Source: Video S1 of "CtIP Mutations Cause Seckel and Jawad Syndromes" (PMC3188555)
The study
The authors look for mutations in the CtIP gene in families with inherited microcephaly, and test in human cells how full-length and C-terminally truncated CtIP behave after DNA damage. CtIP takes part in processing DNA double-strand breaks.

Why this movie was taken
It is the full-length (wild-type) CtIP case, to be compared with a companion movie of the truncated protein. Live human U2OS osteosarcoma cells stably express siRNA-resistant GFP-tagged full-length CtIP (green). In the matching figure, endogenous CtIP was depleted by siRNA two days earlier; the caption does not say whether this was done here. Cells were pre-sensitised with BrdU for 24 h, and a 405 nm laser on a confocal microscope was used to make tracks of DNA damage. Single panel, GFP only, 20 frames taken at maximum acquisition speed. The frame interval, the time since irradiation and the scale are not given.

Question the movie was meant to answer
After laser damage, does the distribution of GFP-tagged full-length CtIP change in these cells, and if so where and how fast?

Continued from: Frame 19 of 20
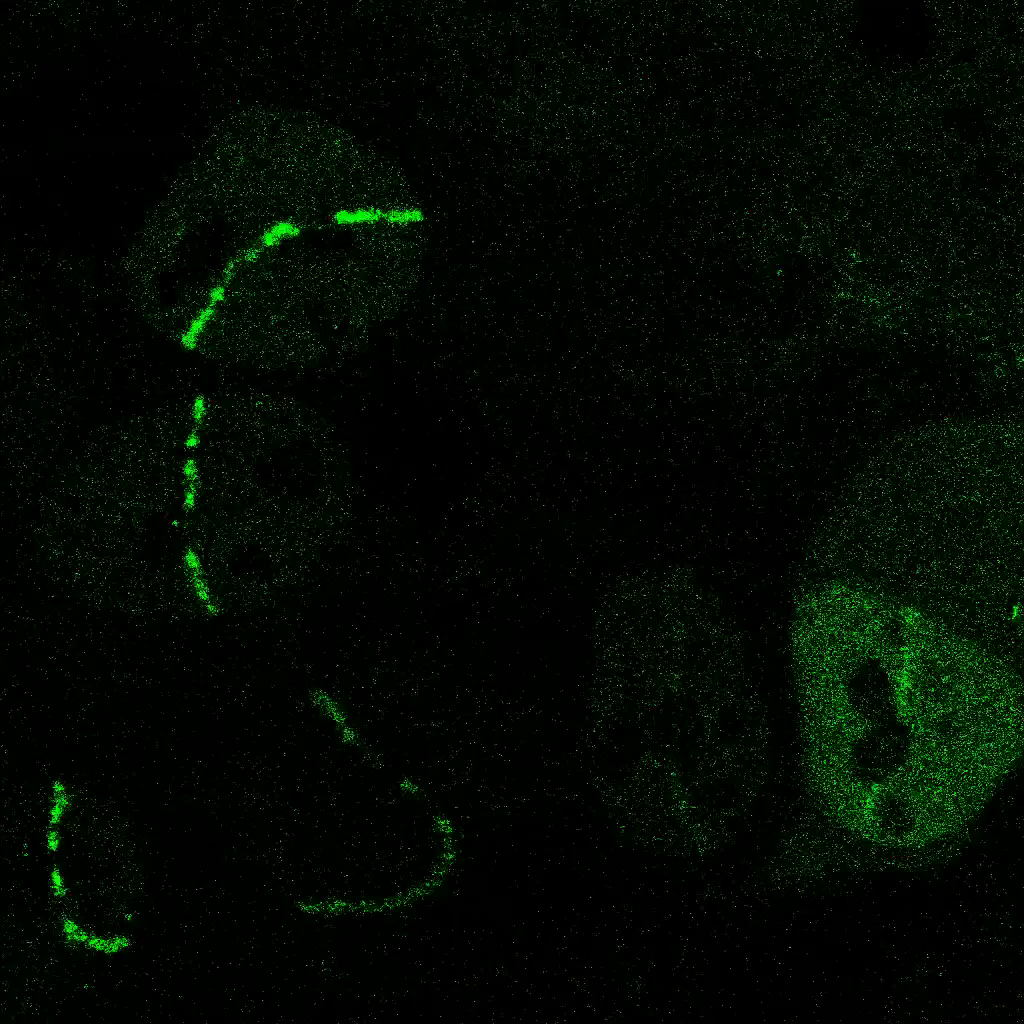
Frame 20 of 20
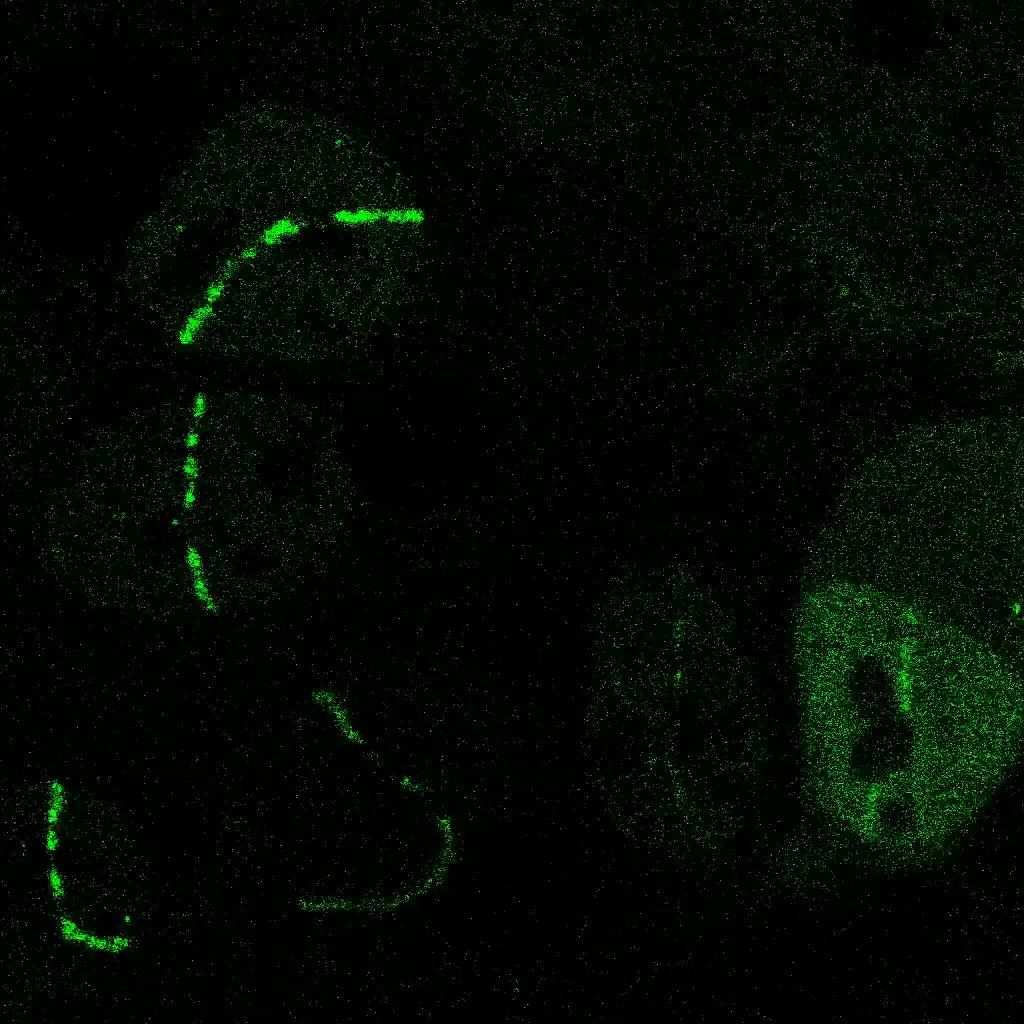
CtIP ends the movie still held on the damaged chromatin: the four clear tracks keep their positions, beads and nucleolar gaps, with no change beyond flicker, which supports a near-steady state.

The dim nucleus beside the brightest one strengthens as a sixth, weak responder. A faint upper row of CtIP containing a compact spot now lines up roughly with its lower streak along the path bleached at the start, as expected for one laser path. This spot has flickered in the same place over the last several frames and is distinct from the older focus, which sits beside the track near a nucleolus and was present before it. The brightest nucleus keeps both segments, while its dimmer neighbour retains only the edge spot.

Overall, full-length CtIP refills the bleached strips within one frame, becomes visibly enriched one to two frames later, keeps accumulating over roughly the next dozen frames and then persists there. Absolute speed remains unknown. Differences between nuclei could reflect cell-cycle stage, CtIP level, damage dose or focus, and retention alone does not show that DNA ends are being resected.

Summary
CtIP helps start the trimming of DNA double-strand breaks. In these U2OS nuclei, full-length GFP-CtIP moves from a mostly mobile nucleoplasmic pool onto laser-damaged chromatin. In frame 1 it is diffuse, low in nucleoli and missing from laser-bleached strips. By frame 2 unbleached CtIP has mixed back in, showing that much of it is mobile. A faint line exceeds its surroundings in one nucleus by frame 3, probably with weak beginnings in three more, and all four are clear by frame 4, so binding sites probably need time to form or mature. In other work, CtIP recruitment depends on NBS1 and ATM (PMC3585124); neither is visible here.

The tracks strengthen through about frame 16. Focus shifts distort the course, including dips in frames 6, 8 and 12 and a simultaneous jump in frame 15. In one nucleus, where a returning landmark suggests a similar depth, the excess on the track still triples between frames 4 and 16. To frame 20 the upper-left track is flat and the others creep up slightly. CtIP stays confined to narrow, beaded tracks interrupted at nucleoli. The upper-left nucleoplasm loses about a quarter of its signal after frame 2, while the brightest, the dim and the non-responding nuclei hold theirs, which fits capture better than general bleaching. The brightest nucleus and its dim neighbour become recognisable as responders later.

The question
Yes: full-length CtIP redistributes to the laser tracks and stays there. The movie answers "whether" and "where" clearly, but "how fast" only partly. Frame 1 shows bleached strips without enrichment, frame 2 their refilling, and frames 3–5 the appearance of CtIP above nucleoplasmic level. Frames 11, 16 and 20 show persistence in the same places. Four nuclei respond clearly, a fifth convincingly and a sixth weakly; a seventh, the brightest nucleus's dimmer neighbour, shows no track. Without a frame interval or the time since irradiation, speed can be given only in frames: detectable two to three frames after the movie begins. In the companion movie, truncated CtIP also forms tracks in both nuclei shown, visible by frame 3, so the missing C-terminus is not needed for accumulation as such. Efficiency cannot be compared without matched timing, focus and expression, and neither movie shows resection.

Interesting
1. Nuclei respond unequally. The brightest nucleus's dimmer neighbour was bleached along its strip to about a third of its flanks, yet never gains CtIP there; the dim nucleus gains only a faint streak. Cells outside S/G2 might retain less CtIP, although mutating its CDK sites left initial recruitment intact in S-phase U2OS cells (PMC3585124); dose, focus or expression could also explain the difference. Confidence in the difference is high, in the cause low. Test with a live S/G2 marker, γH2AX staining and matched expression.

2. CtIP refills the strips before becoming enriched, suggesting that site formation limits recruitment more than diffusion. Confidence is moderate, because reversible GFP dark states could contribute to refilling. Test with timed imaging, undamaged bleach controls, and MRE11 or ATM inhibition; later track FRAP would measure exchange.

3. Truncated CtIP reaches tracks in the companion movie, although purified C-terminal deletions that mimic the disease variants bind DNA poorly or not at all (PMC11317151). Recruitment may therefore rely on protein partners or other CtIP regions. Confidence is high that it accumulates, low in the mechanism; residual endogenous CtIP could bring it along by oligomerising. Test truncations unable to oligomerise in CtIP-depleted cells, with RPA imaging to separate arrival from resection.

